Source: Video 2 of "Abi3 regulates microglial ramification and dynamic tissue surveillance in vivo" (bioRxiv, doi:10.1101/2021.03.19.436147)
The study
The authors compare Abi3 knock-out (KO) and wild-type (WT) mice to learn what Abi3, a gene expressed in the brain mainly by microglia, does in these cells.

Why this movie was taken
It is the representative Abi3-KO recording, paired with a WT one (Video 1). The genotype comes from the caption and file order; no label in the frames confirms it. Mice carry one copy of the Cx3cr1-EGFP reporter, which makes microglia fluorescent. Two-photon imaging was done through a cranial window over primary visual cortex, in an awake, unchallenged mouse on a treadmill, a week after surgery at 8-9 weeks of age. Single panel; colour appears to show signal intensity (black, red, yellow, white; colour table not stated). The brightest objects are mostly cell bodies, the thinner branches their processes. Each frame is a maximum projection of a 50 µm z-stack (25 sections, 2 µm steps). Stacks were taken every 90 s over 45 min (30 time points stated; this file has 28 frames). No clock or scale bar.

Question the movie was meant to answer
How do microglial cell bodies and processes behave over time in the brain of an awake mouse lacking Abi3, and how much of the field do moving processes cover?

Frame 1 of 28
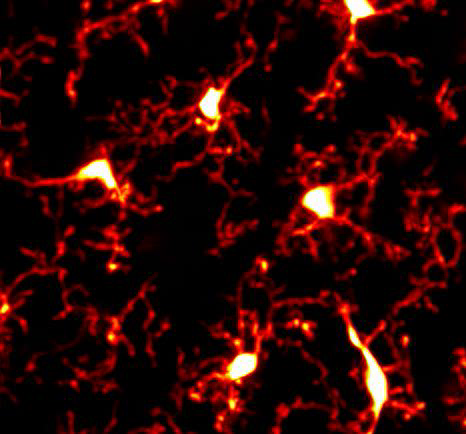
These are microglia, the brain's resident macrophages, in the visual cortex of an awake mouse reported to lack Abi3. One Cx3cr1 copy drives EGFP in their cytoplasm, so thick cell bodies saturate while thin processes glow faintly; neurons, astrocytes and vessels fill the dark gaps unlabelled. In healthy cortex, microglia keep their bodies nearly fixed while processes extend and retract over minutes, sampling synapses and sensing cues such as ATP through P2Y12. This needs actin remodelling, and Abi3 belongs to the Abi family, whose members work in the WAVE complex that activates Arp2/3 to branch actin. Losing it could therefore alter how processes grow, branch or withdraw, which the time series will test.

At the start, the cells look ramified and surveillant: about six bodies sit well apart, each with branched processes, and none cluster as they would around an injury. Processes that seem detached probably belong to cells outside the imaged volume, or have links too thin to resolve. One cell is elongated, tapering into a thick process with a swelling along it; it may lie along a capillary or be repositioning, and one frame cannot decide. Nor can it reveal an Abi3 effect, which requires motion and the wild-type comparison.

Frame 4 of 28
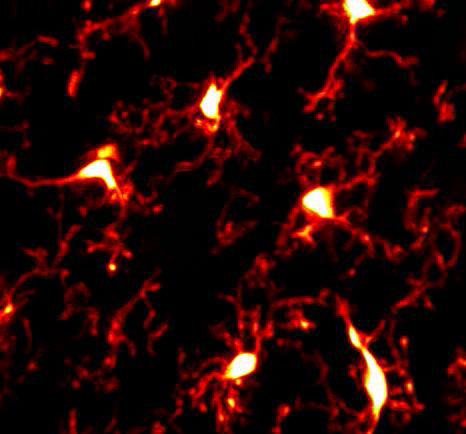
The microglia are surveying: over about 4.5 minutes the cell bodies hold their places while fine processes remodel around them. Beneath the rounded cell in the middle of the group, a forked branch is present from the start; by the fourth time point its longer, descending arm has shortened while the fork's base brightens, as if the arm's cytoplasm were drawing back into the junction. A bulbous tip above the lower cell loses much of its brightness within the first 90 seconds and does not regain it, suggesting that it emptied or reorganised. Such local changes probably reflect actin assembly and disassembly, so the cells still move processes without Abi3, if the genotype is right; whether they do so normally cannot be judged here.

The bright patch beside the bent cell's body appears almost entirely within the last 90 seconds. It could be a rapid bulge or a neighbouring cell, but twigs across the whole field blur and dim at the same moment, so brain movement in the awake mouse is a likely explanation. The elongated cell has not migrated.

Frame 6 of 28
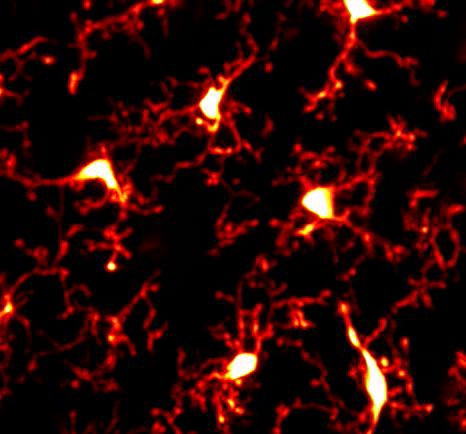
The microglia keep their bodies in place and go on reworking their fine processes over these 3 minutes. The rounded cell's fork completes a withdrawal: its descending arm disappears by the sixth time point while the base brightens into a single wedge, consistent with cytoplasm drawn back toward the cell rather than lost. Beside the elongated cell's body, a new round bead appears faintly at the fifth time point and is bright by the sixth, probably a process tip swelling with cytoplasm; nothing here shows that it contains engulfed material.

The patch above the bent cell has gone within 90 seconds, so brain movement now looks much likelier than a neighbouring body or lasting bulge. Below the upper-central cell, the short bridge between two descending branches and the compact bead beside the body return as they were before the blurred fourth time point, so neither is a new contact or a folding tip. Twigs sharpen across the field at once, and their apparent gain cannot be counted as growth. Local remodelling continues, with no shared direction that would suggest attraction to an injury.

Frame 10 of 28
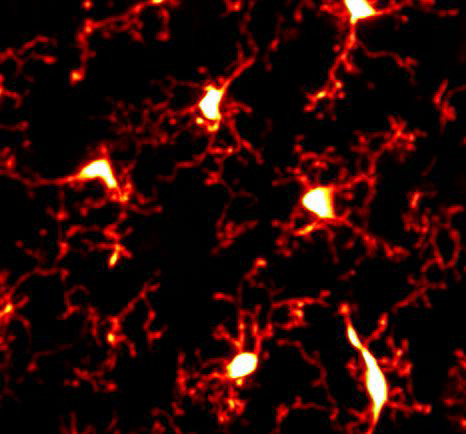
The microglia keep surveying from fixed positions over these 6 minutes, and several swollen process endings now change form. Beside the elongated cell's body, the round bead is brightest at the seventh time point, then within 90 seconds gives way to short twigs that stay as a small tuft. The tip may have spread its cytoplasm into new branches, which would need local actin assembly, though a bead moving in depth could look similar. That cell's upper side branch swells at its end by the ninth time point and partly thins again by the tenth, while its body stays put, which argues against migration.

The long process pointing down toward the bent cell from the upper edge keeps drawing back, by about three-quarters of a cell-body width since the start, and its end gathers into a compact bulb, a slower and steadier withdrawal than the flicker of small twigs. Below the bent cell, a round bulb draws out into a spindle. The lower cell's short side branch near the base of its ascending processes thickens and straightens at the ninth time point. The bridge under the upper-central cell persists, so it may be a standing branch or a lasting overlap in depth. Growth and withdrawal remain local and uncoordinated between cells.

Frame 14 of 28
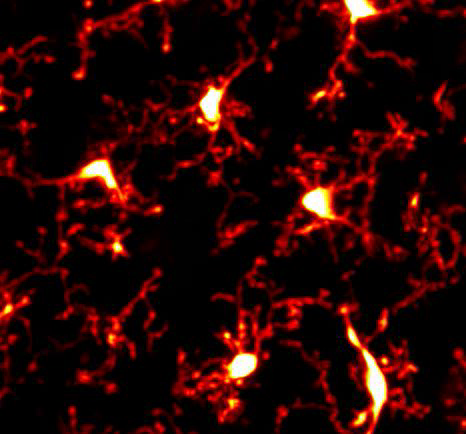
The microglia keep their bodies anchored and remodel tips in different ways at the same time. At the upper edge, a hanging process lengthens from the eleventh time point by about two-thirds of a cell-body width and ends in a small bulb, so this extension takes minutes. Below the bent cell, the spindle nearly holds its length but dims by the thirteenth time point, then becomes a bright knot at its branch point within 90 seconds. Its cytoplasm probably drew back into the junction, though tilting in depth could look similar.

Beside the elongated cell's body, a round bead forms again at the same spot as the earlier one, hinting at a fixed site where a process repeatedly swells. The lower cell's side branch persists and gains a bulbous end, making a passing flicker unlikely. Beside the lower end of the elongated cell, a streak brightens by the twelfth time point and rounds into a bulb by the fourteenth; it may be that cell's process or a neighbour's. Bulbous endings are known on surveying microglia, so they need not mean phagocytosis. Growth and withdrawal coexist, with no shared target.

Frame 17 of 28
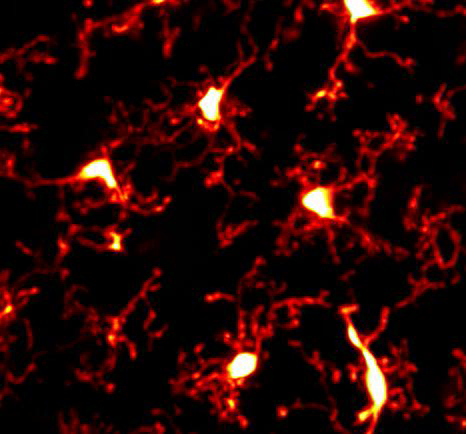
The microglia continue surveying from fixed bodies, and over these 4.5 minutes several processes branch. The hanging process at the upper edge slows, and a side twig buds from its shaft behind the tip at the sixteenth time point, giving a forked outline while the original tip persists. The elongated cell's leading tip changes from a round bead to a short crossbar by the sixteenth and keeps it. Both fit local actin branching. In other microglia, Arp2/3 and the WAVE-complex member CYFIP1 support branching shape and surveillance [PMC12993954], so some of that ability seems to remain without Abi3, if the genotype is right.

At the field's edge beside the bent cell, a bright tip enters and a tangle of twigs grows around it, several times larger than it was a few minutes earlier; its cell body and any local cue lie out of view. Elsewhere cytoplasm is redistributed. The swelling on the elongated cell's side branch empties, leaving an evenly thin arm, and the rounded cell's wedge thins. The bulb at the elongated cell's lower end now joins its body, so it is probably that cell's own process. Between this cell and the lower one, a bulge on a thin process becomes a separate-looking bulb; its link may be too fine to resolve.

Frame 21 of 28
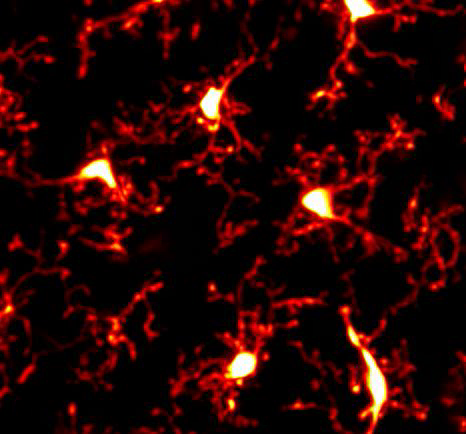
The microglia keep exchanging growth for withdrawal around anchored bodies, and branches formed earlier now prove short-lived. The elongated cell's crossbar collapses to a round bead by the nineteenth time point, and the arm at its lower end fills out, then shrinks to a stub by the twenty-first. Two withdrawals on one cell suggest trial branches whose actin was not stabilised. The lower cell's long side process loses its forked tip at the eighteenth time point and steps back from the elongated cell, widening the space between them to roughly one cell-body width.

Below the bent cell, the bright knot loosens within 90 seconds into several short twigs, although a smaller bright spot returns at the junction by the nineteenth. The tangle at the field's edge beside this cell goes on growing until the twentieth time point, so it is lasting outgrowth or entry by a neighbour. The hanging process at the upper edge lengthens a little further, then loses its end bulb within 90 seconds at the twenty-first.

Between the elongated and lower cells, the separate bulb flattens into a spindle along its process, while a new bright bulb forms close beside the elongated cell's body. Remodelling remains local, and no cell migrates.

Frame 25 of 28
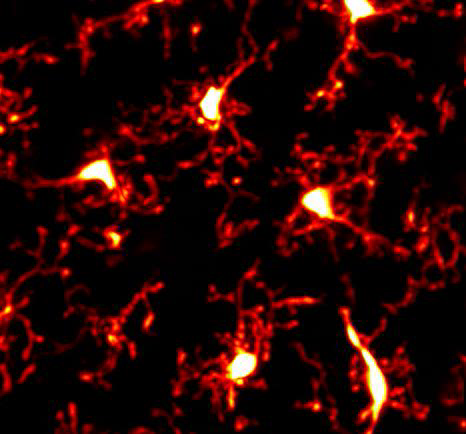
The microglia keep moving cytoplasm between neighbouring parts of the same processes, while their bodies stay anchored over these 6 minutes. Beside the bent cell, a hook-shaped process loses its bright end bulb stepwise by the twenty-fourth time point as its upright arm fills into a continuous curve. The bulb was probably a temporary store that fed the arm, though a change in depth could contribute. Below this cell, the twigs gather back into a bright knot by the twenty-third time point, spread at the next, then gather again, so neither state is lasting.

The long process pointing down toward the bent cell from the upper edge resumes its withdrawal, losing about half a cell-body width at the twenty-second time point and a little more after. The hanging process nearby keeps most of its length while its side twigs shrink, and the bead beside the elongated cell's body fades. The tangle at the field's edge stays large without spreading across the field. Swellings come and go without convergence on any target in view, which fits continuing surveillance.

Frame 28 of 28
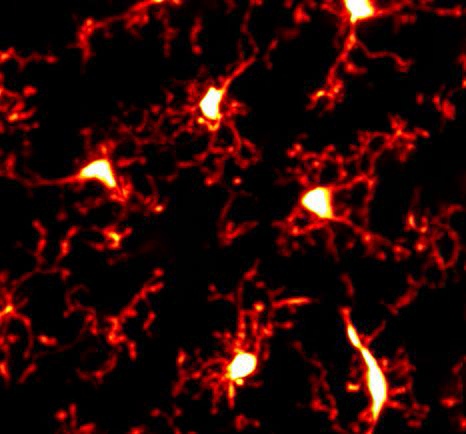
The microglia finish the recording still moving cytoplasm through their processes from anchored bodies. Beside the bent cell, the hook-shaped process reverses: its curved arm thins within 90 seconds while its end bulb brightens again, so the earlier filling was transient, not lasting growth. Below it, the compact knot spreads into short twigs once more, supporting repeated exchange between junction and tips.

Beside the elongated cell's body, the faded bead brightens again by the twenty-seventh time point and becomes a small bar by the last, probably a tip changing shape through local actin assembly. The lower cell's long side process shortens again at the end, leaving a wider space before the elongated cell's tip. Near the upper edge, a bead draws out into a longer process. The rounded cell's branches blur and recover within one interval, which fits brain movement.

Over about 40 minutes, no body migrates and no processes converge within the field. Microglia occupy about 13% of the field at any moment and have passed over about 29% by the end, so surveillance evidently persists without Abi3, if the genotype is right; whether its speed or coverage is reduced needs comparison with wild type.

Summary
Microglia survey cortex from nearly fixed cell bodies, extending and withdrawing fine processes that sample nearby neurons, vessels and debris. Actin assembly drives this: in other work, blocking Arp2/3 or deleting the WAVE-complex member CYFIP1 reduced branching shape and surveillance [PMC12993954], and Abi-family proteins act in the same complex. Cx3cr1-EGFP reports where cytoplasm lies, not actin or signalling.

Over about 40 minutes, six bodies stayed in place and kept their shapes while process ends changed on two time scales. Fast changes took one or a few 90 s intervals: the rounded cell's fork lost an arm and became a wedge (4-8 minutes), tips branched near 23 minutes, the elongated cell's crossbar had collapsed by 27 minutes, and a knot below the bent cell spread and gathered repeatedly from about 25 minutes. Slow changes lasted many minutes: a hanging process lengthened at the upper edge, a neighbouring long process withdrew by about two cell-body widths over the recording, and a tangle of twigs grew at the field's edge from about 20 minutes. Main branches largely persisted. No processes converged on a target in view, though one beyond that edge cannot be excluded. Field-wide dimming at the fourth time point was probably brain movement.

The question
Answered for this recording, with a provisional comparison. Cell bodies do not migrate; each ends within about a tenth of its width of where it began. Processes remain motile, with extension at the upper edge (frames 11-14), retraction below the bent cell (13-14) and reversible forking on the elongated cell (16-19). If the genotype is right, Abi3 is not essential for surveillance. Microglia occupy about 13% of the field at one moment and pass over about 29% in 40 minutes; brain movement inflates the second figure somewhat. The gap between the bent and lower cells stays about 89% unvisited. At the same threshold, the paired wild-type recording gives about 23% and 63%. With thresholds set so that processes fill 12% of each field at a time, cumulative cover is 30% here and 48% in wild type, and newly occupied area per 90 s is about 6% against 13% of process area. This pair therefore fits sparser, slower-exploring processes without Abi3. It is one recording per genotype, with unknown display scaling and imaging depth, so it cannot establish the effect.

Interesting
First, the lower cell's long process lies about a third of a cell-body width from the elongated cell's tip at the start, holds its position until frame 17, steps back at frame 18 as that tip's crossbar collapses, and ends about one and a half widths away. This could help maintain territories, but the two never visibly touch, so contact-dependent withdrawal is a guess; two-colour sparse labelling and three-dimensional tracking would test it.

Second, swellings recur at fixed places. The junction below the bent cell gathers into a knot and spreads (frames 14-28), and a bead beside the elongated cell returns at the same spot around frames 7, 14 and 27. These may be stores of cytoplasm, but the knot region's total signal falls by about a quarter over the movie and dips when the knot spreads, so exchange with other depths or parts of the cell is likely. Three-dimensional EGFP sums and an actin reporter would separate these.

Third, the elongated cell keeps its tapered body and process swelling while its side twigs change. About 30% of microglia sit on capillaries, with slightly fewer main processes and larger bodies [PMC8421455], so it could be one of these. The stable shape is clear, the vessel link a guess; a dye in the blood would test it, with CD206 and P2RY12 staining to exclude a perivascular macrophage.

